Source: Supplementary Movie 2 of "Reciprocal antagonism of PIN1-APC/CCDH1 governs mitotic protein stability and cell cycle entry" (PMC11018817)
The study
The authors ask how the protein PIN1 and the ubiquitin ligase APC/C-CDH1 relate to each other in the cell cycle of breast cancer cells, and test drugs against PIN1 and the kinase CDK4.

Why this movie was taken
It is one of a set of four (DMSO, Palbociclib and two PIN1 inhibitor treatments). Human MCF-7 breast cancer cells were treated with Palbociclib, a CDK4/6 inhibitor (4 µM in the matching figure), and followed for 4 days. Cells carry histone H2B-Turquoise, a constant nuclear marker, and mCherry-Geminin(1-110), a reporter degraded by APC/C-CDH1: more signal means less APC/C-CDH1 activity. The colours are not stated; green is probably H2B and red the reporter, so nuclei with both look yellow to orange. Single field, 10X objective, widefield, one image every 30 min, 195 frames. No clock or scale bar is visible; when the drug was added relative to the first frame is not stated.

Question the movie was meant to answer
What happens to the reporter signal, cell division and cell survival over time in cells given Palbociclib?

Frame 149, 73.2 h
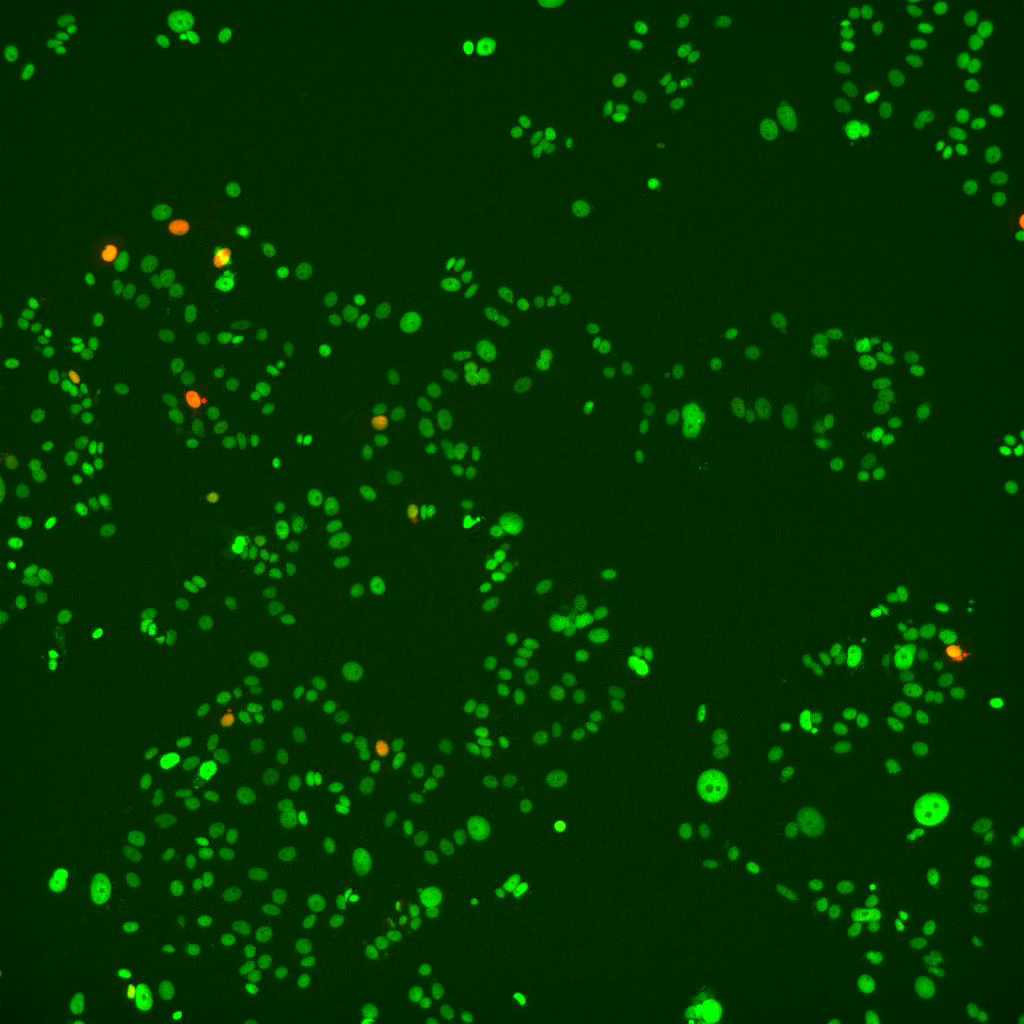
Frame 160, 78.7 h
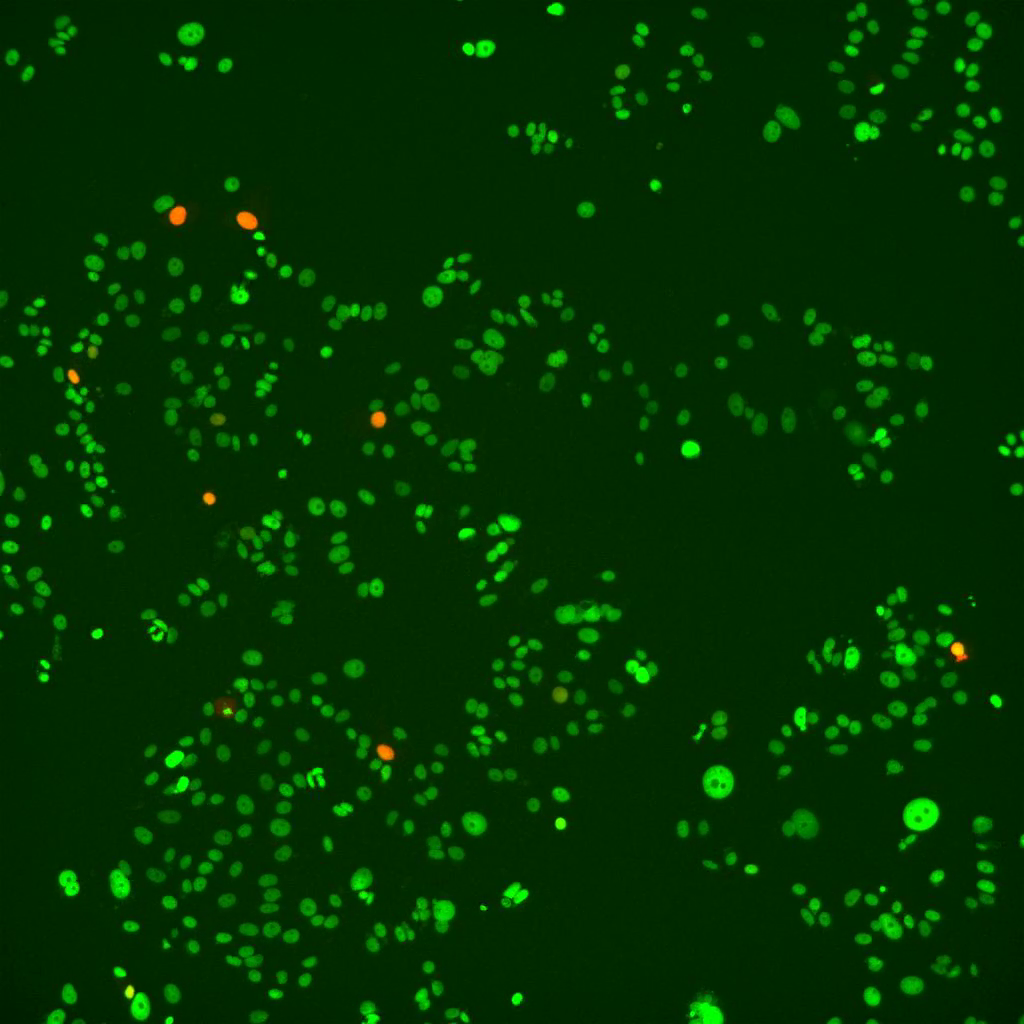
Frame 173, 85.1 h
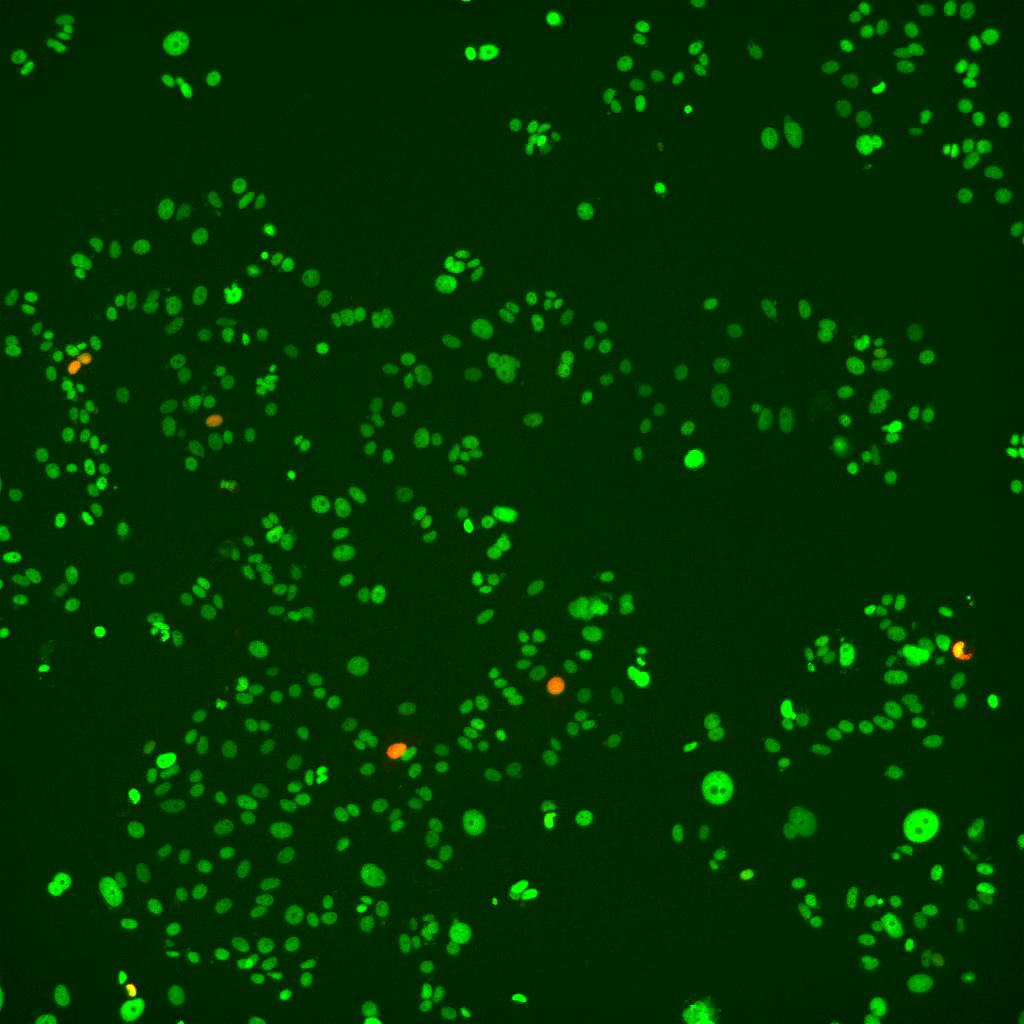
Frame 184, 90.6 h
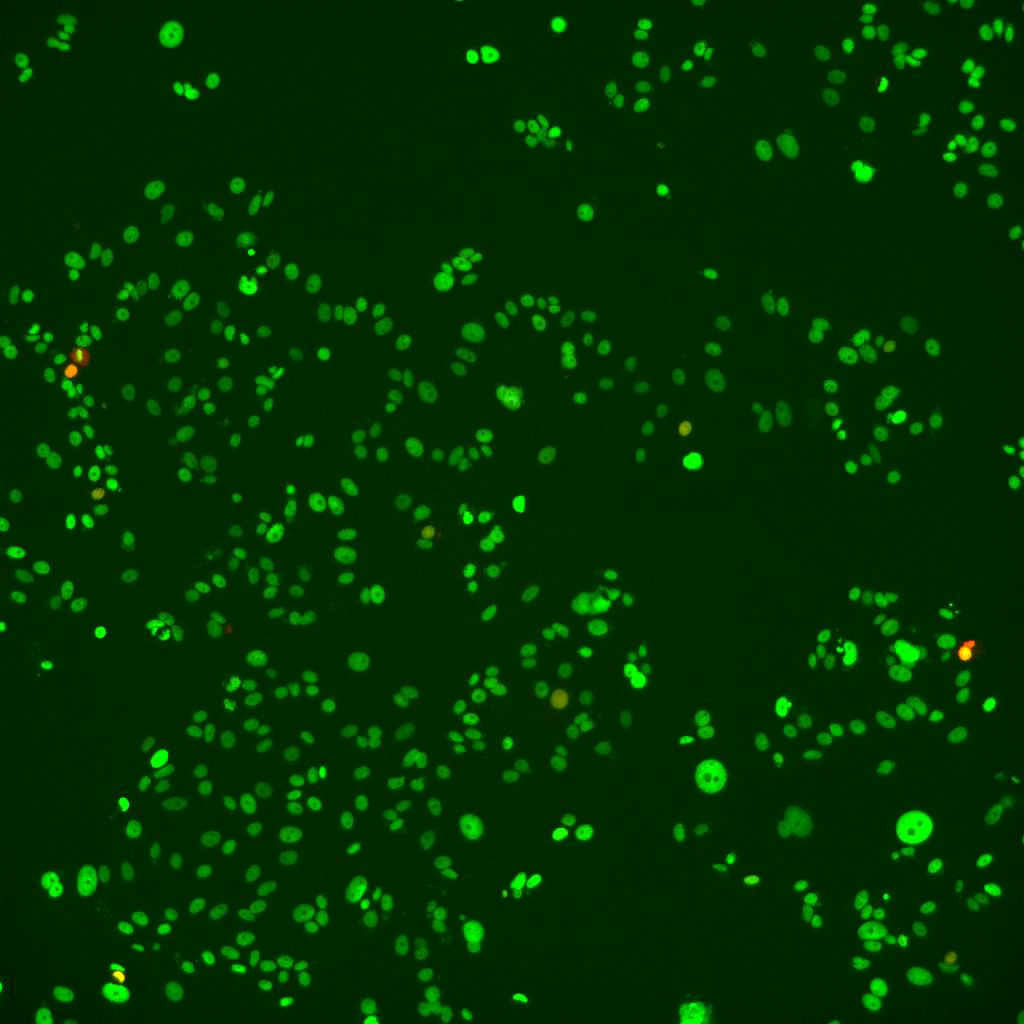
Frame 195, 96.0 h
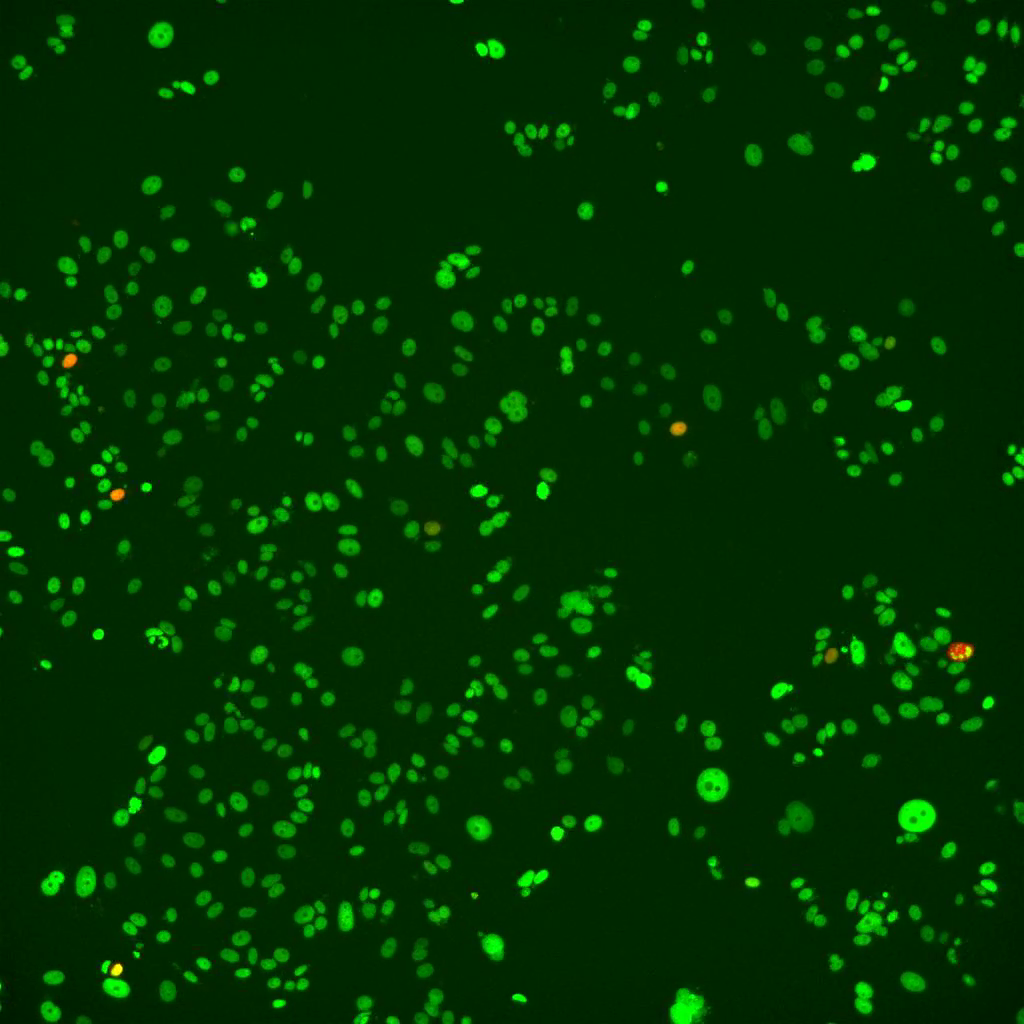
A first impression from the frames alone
Late escapees often fail in mitosis in three different ways. Among few late divisions, one cell clears Geminin but leaves one grainy H2B mass, one stays rounded for about three hours and shrinks to fragments, and one rounds up around scattered H2B clumps for more than two hours. Seen in frames. Faulty mitoses also occur before drug, mainly in visibly large cells. Inference: slipping past CDK4/6 inhibition after long arrest may carry damage into mitosis, so leaky cytostasis could remove or destabilise exactly the cells that escape.

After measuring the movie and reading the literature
Few late dividers fail; cause untested
In one movie of breast cancer cells given Palbociclib, 3 of about 27 late cell divisions failed or stalled, most of the rest went normally, failures also happen without the drug, and the movie cannot show whether the drug raised the rate or why.

The claim that late escapees often fail came out against: 3 of about 27 tracked late divisions failed or stalled, and only two have a seen outcome. The test that would decide the cause, blinded scoring matched for nuclear size with damage markers, was not run and partly cannot be run at 10X.

The three cells are real. One loses its nuclear envelope at f151, clears Geminin by f153 and leaves a single ragged histone mass. One stays condensed for over three hours and leaves mitosis undivided; it then holds a small lobed nucleus for hours, so it slipped rather than simply fragmenting. One enters mitosis at f190 and is still arrested when the movie ends. About 20 other late cells clearly made two daughters; four were only partly visible.

DMSO cells showed about 3 gross failures in 130 mitoses, two of them in giant cells. How strong the excess looks depends on choices made after seeing the events. Counting all three against pooled controls gives p=0.037; dropping the unfinished case, which the control filter would not have admitted, gives p=0.14; the last quarter alone gives p=0.004. Leaving giant cells out of DMSO strengthens the excess, to about p=0.07 for two resolved failures. Control totals are rounded, and late cells were scored unblinded. In this movie the gross earlier failure came after drug; pre-drug strips showed only an unequal giant division. These points go against a pure background reading.

On cause, late cells stay Geminin-positive longer than DMSO cells, 14-15 against 11 hours, and the failures lie at 16, 17 and 42.5 hours. Two were Geminin-negative for roughly a day beforehand. But the lengthening is already present in the first day of drug, some successful cells waited 21.5 hours, and the third cell came from a faulty division 11 hours after drug. Larger late nuclei failed 2 of 6 times and smaller ones 1 of 17, too few to judge. Damage carried over from arrest remains inference.

The paper plots longer S/G2/M under Palbociclib (Supplementary Fig. 6j) and late Geminin episodes (Fig. 5c); I found no account of faulty mitosis under this drug. Enlarged cells released from palbociclib show the same failures live (PMC10659931), and continuous palbociclib raises micronuclei and DNA damage where arrest leaks (PMC8922273). What is left is a few live examples without washout in one field, an ordinary extension of known work. AApin and Sulfopin were viewed but not counted.

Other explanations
A. Replication stress or overgrowth from arrest carried into mitosis, about 35%. For: median Geminin+ time 14 h (f93-148) and 15 h (f149-195) against 11 h in DMSO; failures had 16, 17 and 42.5 h. Cases 1 and 2 were Geminin-negative for roughly 25 h first (approximate tracking through neighbours). Larger late nuclei (250 px or more by Geminin area) failed 2 of 6, smaller ones 1 of 17 (areas; p about 0.16 by hand). Against: successful late cells also reached 21.5 h and over 340 px; case 2 has an ordinary area (184 px, DMSO median 185); Geminin+ time is already 14 h at f53-92; case 3 had a prior defect.
B. Light damage or culture ageing, about 8%. For: all three fall in the last quarter. Against: DMSO cells up to f183 divide mostly normally; DMSO f184-195 was not sampled.
C. Display or tracking artefact, about 2%. Against: events persist over frames in both channels.

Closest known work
Nearest: PMC10659931 (opened). Enlarged RPE1 cells released from palbociclib arrest show long mitosis, nuclear fragmentation, mitotic slippage and G2 slippage on live imaging. Same phenotypes; differs by washout, RPE1 and a size-controlled design.
PMC8922273 (opened). Micronuclei and gamma-H2AX rise during continuous 1 uM palbociclib over weeks where arrest is incomplete, in several cancer lines; MCF7 form micronuclei after washout. Same idea of leaky cycling causing damage; differs by fixed scoring and time scale.
Left as new: three live examples, two resolved, in MCF-7 about 50 to 71 h after drug-free start plus drug on board (movie 75-96 h), without washout; no demonstrated rate or cause.
Abstract openings only: PMC12871375, PMC8596008.

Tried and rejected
Rejected: 'often' (3 of about 27). Rejected: case 2 as plain shrinkage to fragments. Rejected: case 3 as evidence for long arrest alone, since its mother divided faultily. Not settled: nuclear size (2 of 6 large against 1 of 17 smaller late nuclei). Withdrawn: the earlier statement that size does not matter, and the statement that pre-drug cells of this movie show the same gross failures; the non-drug evidence comes from DMSO. Not run: size-matched blinded scoring, full DMSO census, sister fates. Missed by the method: Geminin-dim and crowded mitoses.

